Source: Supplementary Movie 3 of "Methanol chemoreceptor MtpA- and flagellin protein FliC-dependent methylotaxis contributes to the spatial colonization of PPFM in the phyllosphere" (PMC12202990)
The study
The authors follow Methylobacterium sp. strain OR01, a pink-pigmented bacterium that grows on methanol, on its host plant red perilla. They use fluorescent strains, microscopy and cell counts to ask what affects where the bacteria live on the aerial plant surfaces.

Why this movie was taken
It is a comparison for a similar movie of GFP-expressing OR01 near stomata (leaf pores). Here the bacteria are Escherichia coli HST08 expressing GFP (HST08-GFP), a strain the authors describe as having no motility. The leaf is presumably red perilla; the movie caption does not name the plant. Single panel, confocal microscope: green is GFP fluorescence, and grey appears to be the transmitted-light view of the leaf surface with its stomata. Some green may be leaf autofluorescence; the paper does not say. Recorded for 24 s, played at 1x speed (240 frames in the file). No clock is printed. Scale bar 20 µm.

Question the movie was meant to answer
How do these E. coli cells behave on the leaf surface, and what do they do in relation to the stomata?

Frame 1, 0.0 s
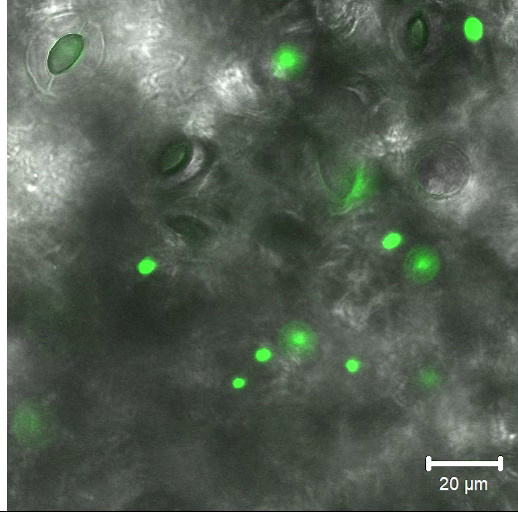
A leaf epidermis is the habitat here, and GFP-expressing E. coli HST08 are the test particles on it. Pairs of guard cells swell or shrink to open or close each stoma, controlling CO2 uptake and water loss. Leaves also release methanol, a by-product of pectin remodelling in their walls, largely through these pores. OR01 can grow on methanol; ordinary E. coli cannot, and this strain is described as non-motile. It therefore probes what happens near stomata without swimming: cells that are free in a liquid film should jitter by Brownian motion, perhaps several micrometres over 24 s, or drift together with any flow, while attached cells should stay put.

At the start, roughly ten bacterial signals lie scattered singly over the epidermis, with no obvious crowding at the lens-shaped stomata. Compact, saturated spots are probably single cells or small clumps near the focal plane, looking larger than a 1 by 2–3 µm rod because of glare; the wide, dim halos are probably cells at other depths on this uneven surface. The faint signal within the stomata and the brighter crescent near the centre follow plant structures, so they are probably autofluorescence, though bacteria there cannot be excluded. One frame cannot yet separate attached from suspended cells.

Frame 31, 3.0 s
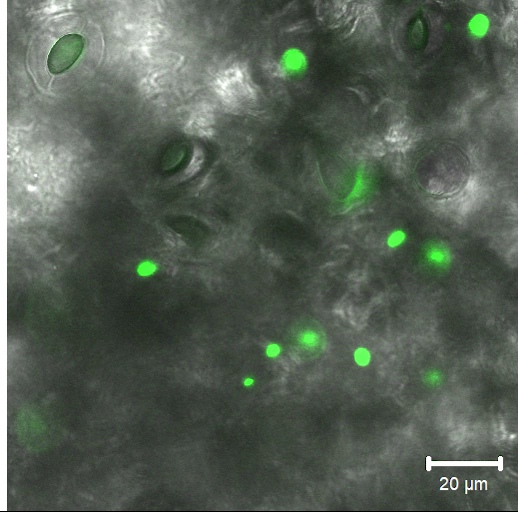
Most of the E. coli are suspended in a liquid film and carried by a slow flow, not attached to the epidermis. Nearly all shift the same way by about 1–4.5 µm in 3 s, while the stomata stay fixed, which argues against leaf or stage movement. Swimming E. coli typically cover 10–30 µm per second in individual directions, so this slow, shared drift fits the non-motile description. Evaporation or liquid settling under a coverslip could drive it.

Displacements differ between neighbours, probably from Brownian motion and different flow speeds at different depths. One elongated signal near the crescent also changes its tilt, as a freely tumbling rod would. Several cells sharpen or spread as they probably move in depth, so the halos are better read as cells suspended within the film than as cells on uneven leaf surface. The leftmost compact cell barely joins the drift, but it jitters by about 0.5–0.8 µm from second to second, so it is probably in slower liquid rather than stuck.

No cell turns toward a stoma; the drift ignores the pores. The crescent stays put, supporting its plant origin.

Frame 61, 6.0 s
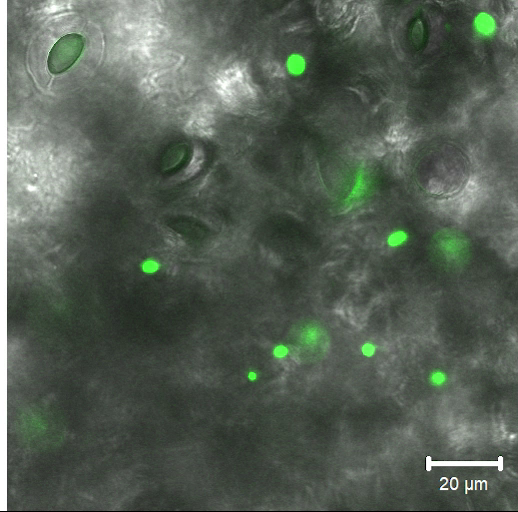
The E. coli remain passive particles in the liquid film, carried by a slow flow while thermal motion scatters them. The mean shift is about 1.4 µm in 3 s, still in the shared direction, but individual cells range from almost no net movement to nearly 5 µm. One cell moves mostly across the drift. Micrometre-sized rods in water should diffuse about 1–1.5 µm along each axis in this time, so Brownian motion can explain much of this spread without swimming, while the fastest cell is probably in faster liquid.

The cells also wander in depth. The fastest cell lies below a round, double-walled structure about 14 µm across with no pore slit, which is not a stoma and may be a small gland hair seen from above (perilla leaves carry several gland types, PMC8214284). That cell blurs within about a second and stays diffuse, while one farther down the leaf sharpens by 6 s. The elongated cell barely travels yet changes tilt, so it may be rotating freely or loosely held.

The leftmost cell now moves about 1 µm with the flow. No cell gathers at or enters a stoma, and the pores show no visible change.

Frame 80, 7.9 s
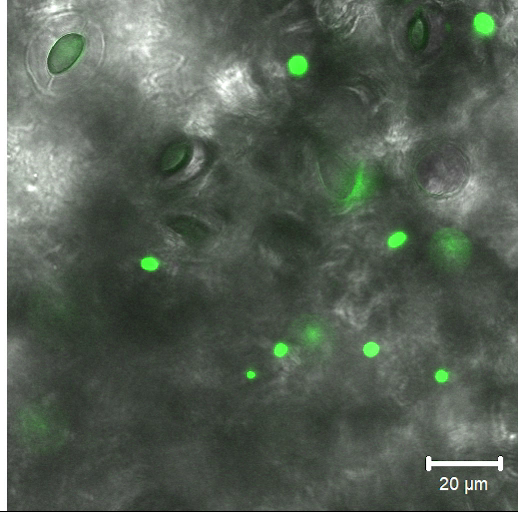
The E. coli take one small passive step in which thermal jitter largely hides the drift. Individual cells shift by about 0.2–1.1 µm in mixed directions, and their mean displacement is only about 0.3 µm. Those positions change in one step, between 6.6 and 7.0 s, with identical cell positions on either side, so the pauses reflect an image refresh about once a second rather than cells stopping and starting. Brownian motion alone would account for steps this small, perhaps damped by the nearby surface, so one such step cannot show whether the flow itself has slowed.

The diffuse cell in the lower group fades further and a compact neighbour broadens, while the cell beyond it tightens, which probably reflects movement in depth or rod rotation rather than growth, as E. coli needs at least 20 minutes to divide. The elongated cell shifts about 0.3 µm with only a slight tilt change, so loose attachment remains possible. No cell moves to a stoma, and the pores look unchanged.

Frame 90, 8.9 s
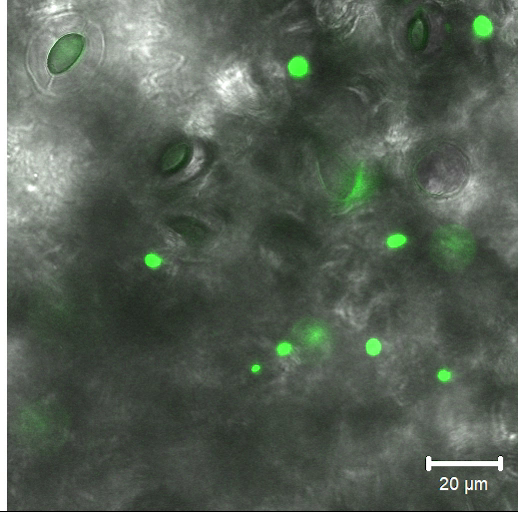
The suspended E. coli are still carried passively, and the shared drift shows again on top of thermal jitter. The cells in the lower half of the leaf area all shift broadly the same way by about 0.6–2.1 µm, with the smallest, most compact cell moving farthest. The two nearest the upper stomata move only about 0.5–0.8 µm, in another direction. All of this comes in one image refresh, about a second after the last, and diffusion alone could produce most steps of this size, so the shared direction only suggests local flow.

The elongated cell moves only about 0.3 µm while its long axis rotates by roughly 20°, which fits free rotation or loose attachment. The leftmost cell moves 1.2 µm, further evidence against tethering. That step brings it slightly closer to the nearest stoma, but one step matching its neighbours' drift is not attraction, and no cell reaches a pore.

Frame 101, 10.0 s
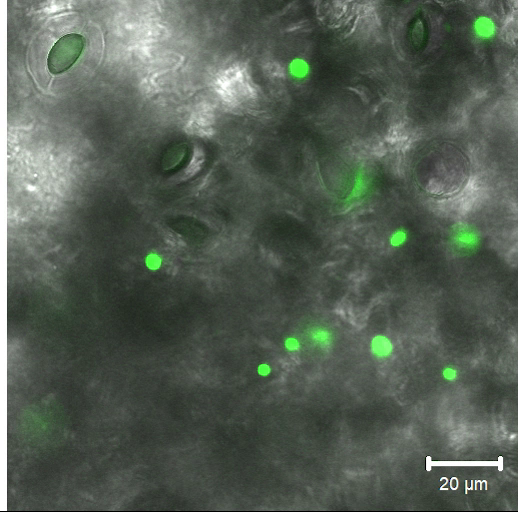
The slow flow through the liquid film still carries the E. coli, and the case for flow is now stronger. Over two image refreshes the cells in the lower group and the diffuse cell below the round structure all move the same way, by about 1.5–3 µm. Diffusion should scatter such rods in independent directions, so this agreement among widely spaced cells points to flow.

The drift is uneven. The two cells near the upper stomata move only about 0.5 µm, and the leftmost cell steps out and nearly back, ending about 0.2 µm away. These cells probably sit in slower liquid, perhaps closer to a surface. The elongated cell moves about 1 µm and rotates by roughly 30°, which favours free suspension over firm attachment.

Two diffuse cells tighten while two compact ones broaden, so the cells probably change depth or tilt independently; a focus shift alone is unlikely. No cell reaches a stoma, and the pores look unchanged.

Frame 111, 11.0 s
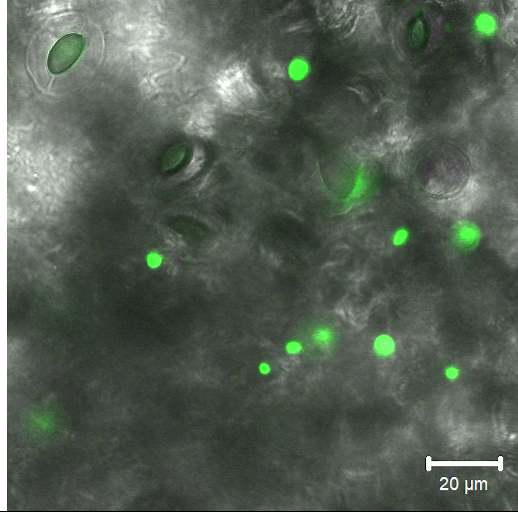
The suspended E. coli take one more small passive step, with weak flow and thermal motion now about equal in size. In the single image refresh of this interval, cells move about 0.3–1 µm. Most share one general direction, as expected for cells carried by liquid, yet each step alone is within what diffusion allows in about a second. One compact cell in the lower group moves about 1 µm partly across that direction while its neighbours keep to it, so local jitter is the simplest explanation.

The cell that crossed the drift also changes from nearly round to elongated, probably because a rod seen near end-on has tipped toward the image plane. The elongated cell near the crescent turns slightly more upright, adding to the case for loose suspension. The cell below the round structure and the dim one at the lower leaf edge brighten and tighten, probably by moving in depth.

No cell approaches or enters a pore, and the guard cells show no visible change.

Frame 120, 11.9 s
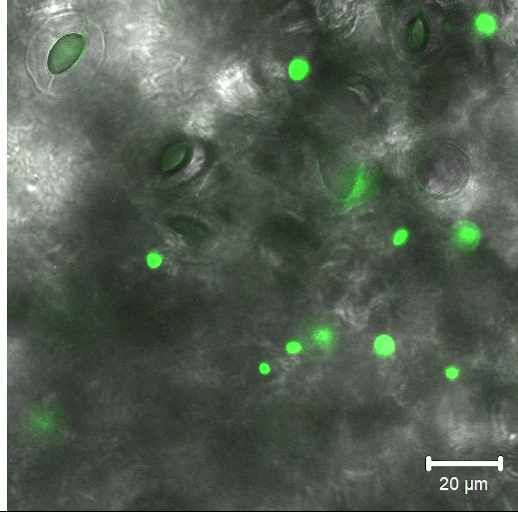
The E. coli show no visible change here. Every cell, compact or diffuse, keeps the same position, tilt and sharpness from 11.0 to 11.9 s, and the guard cells and pores are unchanged too. This is almost certainly one microscope image held between refreshes, because suspended micrometre-sized rods should diffuse by roughly half a micrometre or more along each axis in this time, and they cannot all stop jittering, turning and changing depth together.

The stillness therefore says nothing about attachment to the epidermis or a pause in the flow. It fits the earlier estimate that the refreshes come about a second apart. The last real evidence remains the small passive steps before 11.0 s, with no cell at a stoma.

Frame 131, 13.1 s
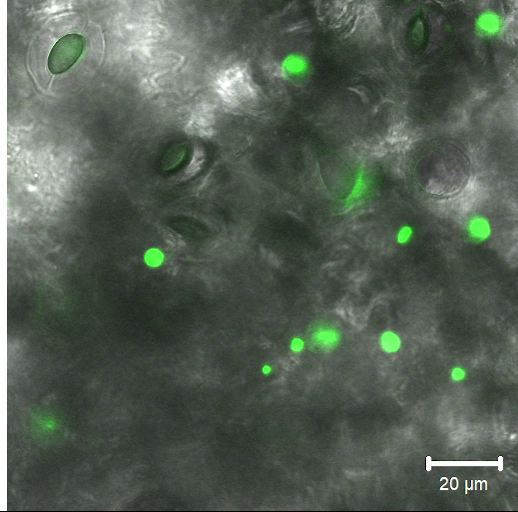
The flow still carries the suspended E. coli, unevenly, and motion resumes at the next image refresh, confirming that the stillness at 11.9 s was a held image. Over two refreshes most cells in the lower half move the same way by about 0.6–1.9 µm, but the cell below the round structure travels about 3.5 µm in steps that agree. Diffusion rarely carries a rod that far in two seconds, so that cell probably sits in a faster layer of liquid. The one near the upper stomata shifts about 1.5 µm largely against the drift and blurs, as thermal motion in slower liquid would allow.

The elongated cell tilts over, then back, while moving about 1.2 µm, as expected for rotational Brownian motion. A lower-group neighbour goes from oval to round, probably tipping toward end-on, and another blurs and then tightens.

The leftmost cell moves only about 0.6 µm while broadening, probably changing depth or tilt. No cell enters a pore, and the guard cells look unchanged.

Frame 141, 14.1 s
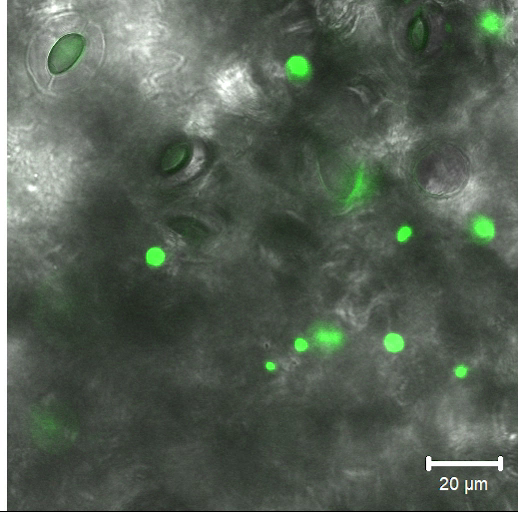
The flow now carries the suspended E. coli across nearly the whole leaf area, in one image refresh just before 14.1 s. Most cells, compact and diffuse, step the same broad way by about 0.5–1.6 µm while the stomata stay fixed. Each step is within the reach of diffusion in a second, but such agreement among widely spaced cells is hard to get from independent thermal kicks.

The two cells near the upper stomata now drift with the rest, by about 0.8 µm, so my idea that they sit in slower liquid is weaker. The elongated cell moves only about 0.3 µm but looks shorter, probably because it is tipping out of the image plane.

The dim cell at the lower leaf edge loses its bright core, while one near the upper stomata sharpens, probably through independent depth changes. The leftmost cell edges about 0.5 µm nearer a stoma, no more than drift explains, and no cell enters a pore.

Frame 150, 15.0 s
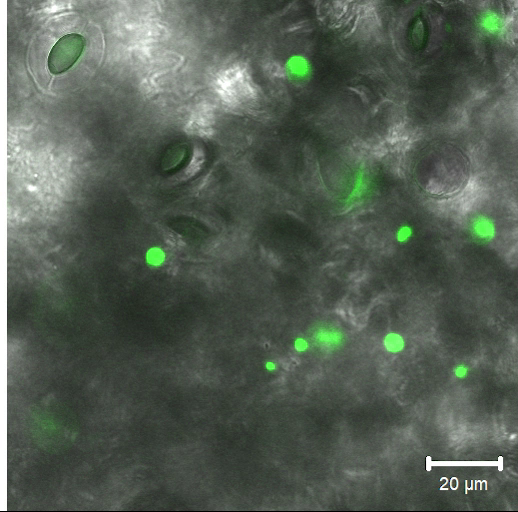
The E. coli show no visible change from 14.1 to 15.0 s: every cell keeps its position, tilt and sharpness, including the small compact cells and the diffuse one in the lower group, and the guard cells and pores are the same. As at 11.9 s, this is almost certainly one microscope image held until the next refresh, because freely suspended rods would jitter, turn and change depth independently within a second, and they cannot all stop together.

The stillness is therefore no evidence that cells have stuck to the epidermis or that the flow has paused. The last real movement remains the shared step just before 14.1 s, which suggested passive carriage by the liquid film. The leftmost cell is still beside its nearest stoma rather than in it, and there is no new evidence that any cell is drawn toward a pore.

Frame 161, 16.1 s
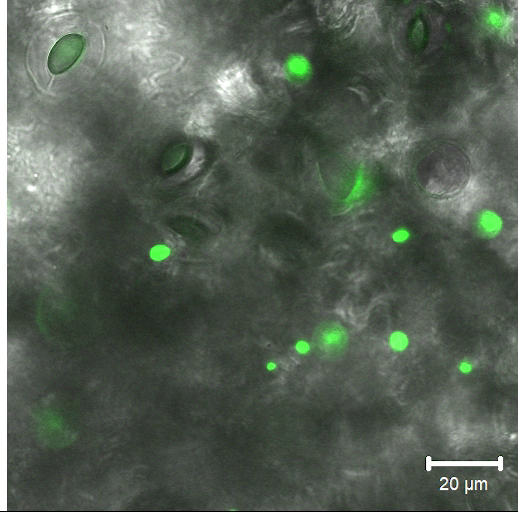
The flow resumes carrying the suspended E. coli, confirming that the stillness at 15.0 s was a held image. Over two refreshes most cells share the familiar drift direction, by about 1–2.4 µm, and the cell below the round structure again travels farthest, supporting a faster layer there. The smallest cell and the upper one between the stomata barely move. The elongated cell goes about 1 µm against the drift while its visible long axis swings by roughly 35–45°, first looking rounder, then lying flatter; rotational Brownian motion can do this without flagella.

The leftmost cell moves about 1.6 µm closer to its nearest stoma and changes from round to oval, probably tipping toward the image plane. Its neighbours drift the same way, so the flow explains this approach without attraction, and it remains outside the pore.

The upper cell and the diffuse one in the lower group soften while others stay compact, as expected for independent movement in depth. A very faint disc about 20 µm wide, upstream of the leftmost cell and already there in the first seconds, gains a brighter rim at 15.1 s; it is probably a cell far above or below focus that has tilted or shifted. A signal just appearing at the lower edge is probably another cell drifting in.

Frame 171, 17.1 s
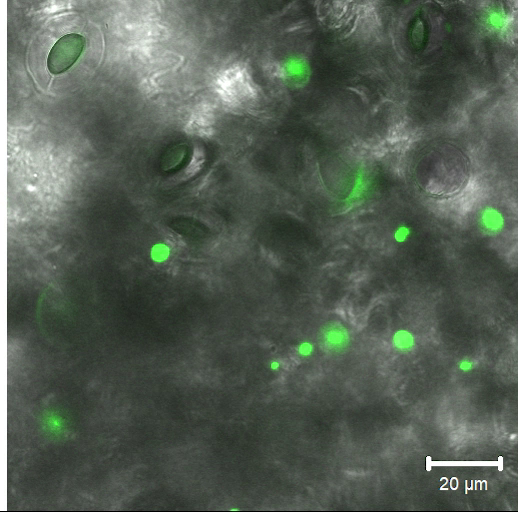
Flow and thermal motion again move the suspended E. coli passively, all in one image refresh just before 17.1 s. Most of the lower group shares the usual drift, by about 0.8–1.3 µm, while the upper cell between the stomata slips back about 0.8 µm and spreads into a wider halo. Each step is small enough for diffusion alone; only the shared direction points to flow.

The elongated cell moves about 0.5 µm but swings by roughly 35°. A sphere 2 µm across in water turns by about 30° per second through Brownian motion (from the rotational diffusion given in PMC3329434), so this needs no flagella and argues against firm attachment.

The leftmost cell stops approaching its stoma: its position barely changes while it goes from oval to round, probably tipping toward end-on. A stalled approach fits chance and drift better than attraction.

The dim cell at the lower leaf edge and the diffuse one in the lower group tighten as the upper cell blurs, so they probably move independently in depth. No cell enters a pore.

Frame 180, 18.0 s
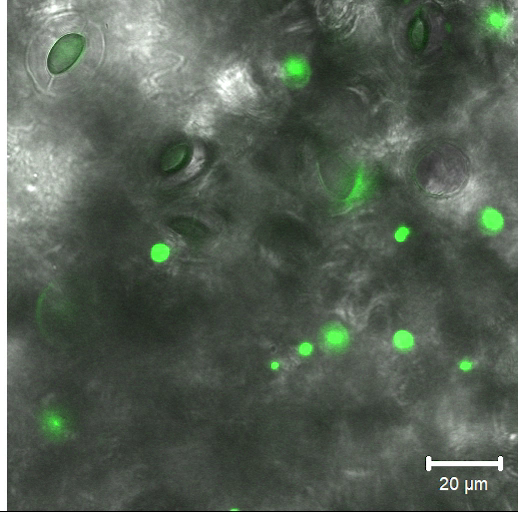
The E. coli show no visible change from 17.1 to 18.0 s: every cell keeps its position, tilt and sharpness, including the elongated cell that had just swung by tens of degrees and the diffuse cell in the lower group. The guard cells and pores are the same as well. As at 11.9 and 15.0 s, this is almost certainly one microscope image held between refreshes, since rods that were turning and drifting freely a moment earlier could not all stop together.

The stillness therefore says nothing about attachment or the flow, and the leftmost cell's unchanged place just outside its stoma is not evidence that it has settled there. The last real information is still the passive step just before 17.1 s, with no cell in a pore. At one image per second, brief back-and-forth movement would go unseen, but sustained swimming would show as jumps of many micrometres, and no tracked cell has stepped more than about 2.3 µm.

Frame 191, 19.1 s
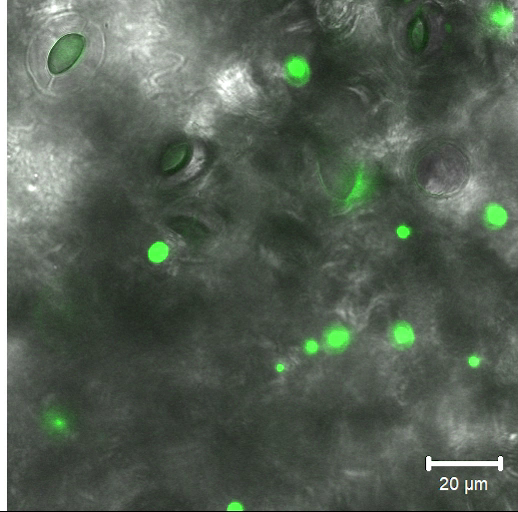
The flow resumes carrying the suspended E. coli at the next image refresh, so the stillness at 18.0 s was a held image. Over two refreshes most cells share the usual drift, by about 0.7–2.5 µm. The cell at the far end of the lower group goes farthest in two agreeing steps, as expected for faster liquid, while the smallest cell follows the drift and then slips across it, as thermal motion would allow. The signal at the lower edge moves further into view along the drift, supporting another cell being carried in.

The elongated cell becomes nearly round, probably tipping end-on. The upper cell between the stomata tightens while one in the lower group gains a halo, consistent with independent movement in depth. The wide, faint disc upstream of the leftmost cell loses its bright rim but stays in nearly the same place, so this source, probably a cell far out of focus, has changed depth or tilt rather than left.

The leftmost cell moves only about 0.4 µm, slightly away from its stoma, a step small enough to be thermal jitter. No cell enters a pore.

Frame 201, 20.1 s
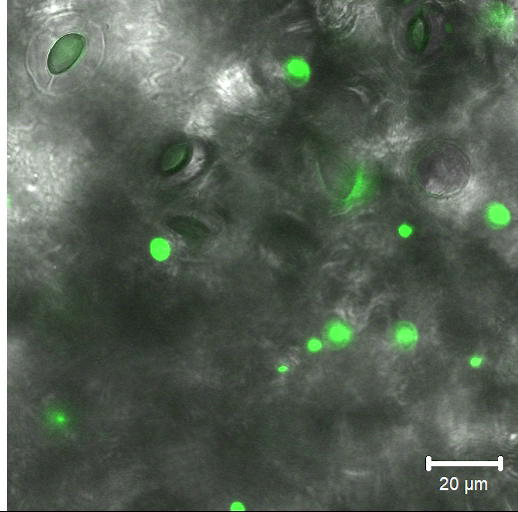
The slow flow carries the suspended E. coli again, in one image refresh just before 20.1 s. Cells across most of the leaf area step the same broad way by about 0.5–1.4 µm, except the two cells near the upper stomata, which barely move. Diffusion alone allows steps this small, but not easily such agreement.

A faint signal lights up at the upstream edge of view, where weaker flashes appeared in the same place between about 12 and 16 s. It is therefore probably an object sitting just outside the field, such as a bacterium or plant material, and not clear evidence of a cell being carried in.

The smallest cell changes from round to a flat oval, as a rod tipping into the image plane would. The cell beside the upper right stoma loses its bright core and one in the lower group broadens into a ringed halo, while the dim cell at the lower leaf edge stays compact, so these cells probably change depth independently.

The leftmost cell moves about 0.9 µm back toward its stoma. Its neighbours drift similarly, so this needs no attraction, and no cell enters a pore.

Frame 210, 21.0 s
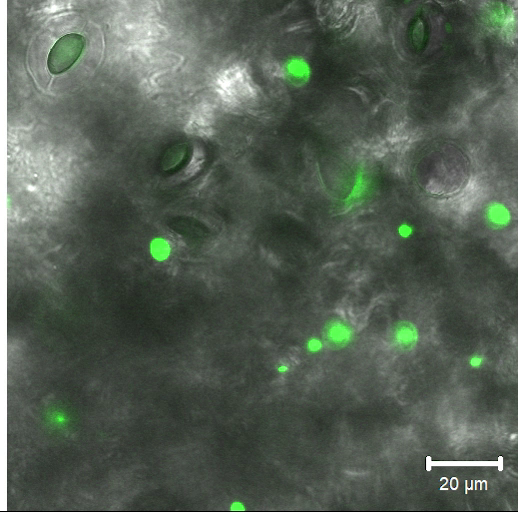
The E. coli show no visible change from 20.1 to 21.0 s: each cell keeps its position, tilt and sharpness, including the flat oval smallest cell and the ringed halo in the lower group. The guard cells, pores and crescent are also unchanged. As at 11.9, 15.0 and 18.0 s, this is almost certainly one microscope image held between refreshes, because rods that had just drifted and turned in the liquid film could not all lose their thermal motion at once.

The stillness therefore gives no evidence of attachment or of a pause in the flow. The leftmost cell's unchanged place just outside its stoma does not show that it has settled there, and the steady glow at the upstream edge of view adds nothing about whether that source is fixed. The last real evidence remains the shared passive step just before 20.1 s, with no cell visibly entering a pore.

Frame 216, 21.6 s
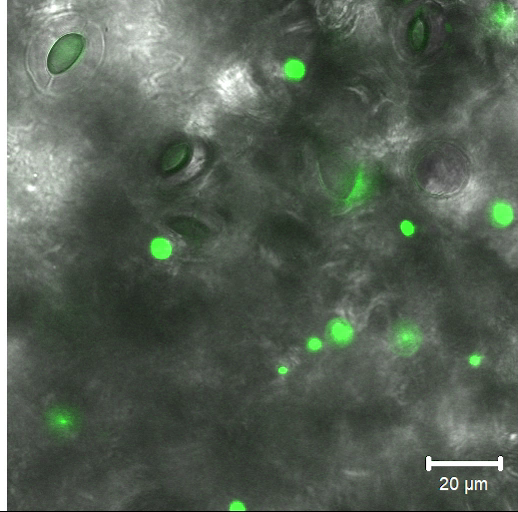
Thermal motion now competes with the flow in the suspended E. coli, in one image refresh just after 21.0 s that ends the held image. Cells step only about 0.3–1.2 µm, within diffusion's reach in a second. The cell below the round structure and the dim cell lower down on the upstream side broadly follow the drift, but the upper cell between the stomata slips back about 0.9 µm, and the smallest cell moves across it.

The elongated cell, which had been near end-on, becomes oval again, as a rod tipping back toward the image plane would. One lower-group cell spreads into a wide, faint disk while the upper cell tightens, so they probably move independently in depth.

The signal at the upstream edge of view fades almost completely where it was, as its weaker flashes did before, which fits a source wavering in depth or just outside the field rather than one travelling with the flow. The leftmost cell moves only about 0.4 µm and stays outside its stoma; no cell visibly enters a pore.

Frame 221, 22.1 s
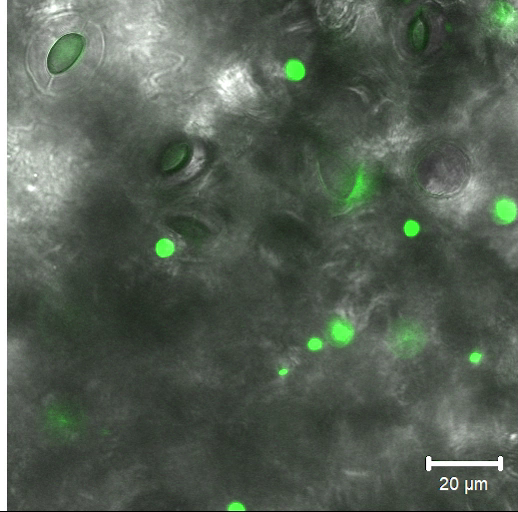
The flow carries some of the suspended E. coli while others barely move, in a single image refresh just before 22.1 s. The leftmost cell, the elongated cell and the one below the round structure each step about 1.1 µm the same broad way, downstream. Most of the lower group and the upper cell between the stomata shift only about 0.2–0.4 µm. Thermal motion could produce either step in a second, so different flow speeds at different depths are possible but not shown.

The elongated cell becomes nearly round again and the smallest cell tilts, as freely rotating rods would. The diffuse lower-group cell and the dim one on the upstream side both fade, probably moving farther out of focus, while the leftmost cell tightens, so a shared focus change is unlikely to explain everything.

The leftmost cell ends about 1 µm nearer its stoma, but cells far from that pore made the same step, so passive carriage suffices. No cell visibly enters a pore.

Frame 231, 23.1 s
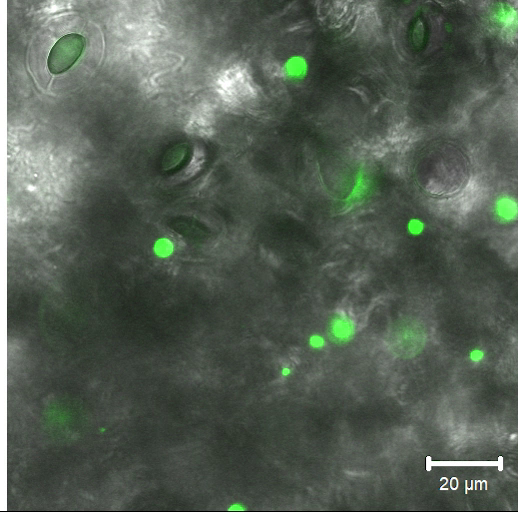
The weak flow and thermal motion still carry the suspended E. coli passively, in one image refresh just before 23.1 s. The upper cell between the stomata, the compact cell below the crescent and most of the lower group step about 0.6–1.2 µm, broadly downstream. Diffusion could produce each step, so only their agreement points to flow.

The smallest cell goes from oval to a compact dot, probably tipping end-on, while the far cell of the lower group becomes more oval. The upper cell broadens and the dim upstream cell loses its core, as a tiny spot beside it sharpens; independent depth changes fit, though that spot could be debris.

The leftmost cell slips back about 0.5 µm from its stoma, so its nearness has not become entry or clear attachment. Across 23 s, the movie shows no gathering at pores, consistent with non-motile cells; it cannot test whether they would stay there over longer times.

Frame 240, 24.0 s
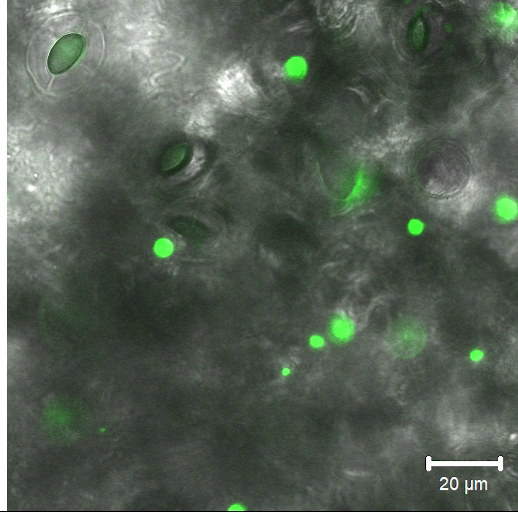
The E. coli show no visible change from 23.1 to 24.0 s: every cell keeps its position, tilt and sharpness, including the diffuse lower-group cell, the dim upstream cell and the tiny spot beside it. The guard cells and pores are unchanged too. As in the earlier pauses, this is almost certainly one microscope image held to the end of the file, because suspended rods could not all lose their thermal motion together.

The movie therefore ends with the leftmost cell beside its nearest stoma, but with no evidence that it has attached or entered. Over the whole recording, slow flow plus Brownian motion is enough to explain how these cells travel, turn and change depth, and none visibly gathers in a pore. That fits a strain without motility, although about one image per second, few cells and only 24 s leave weak attraction or later attachment untested.

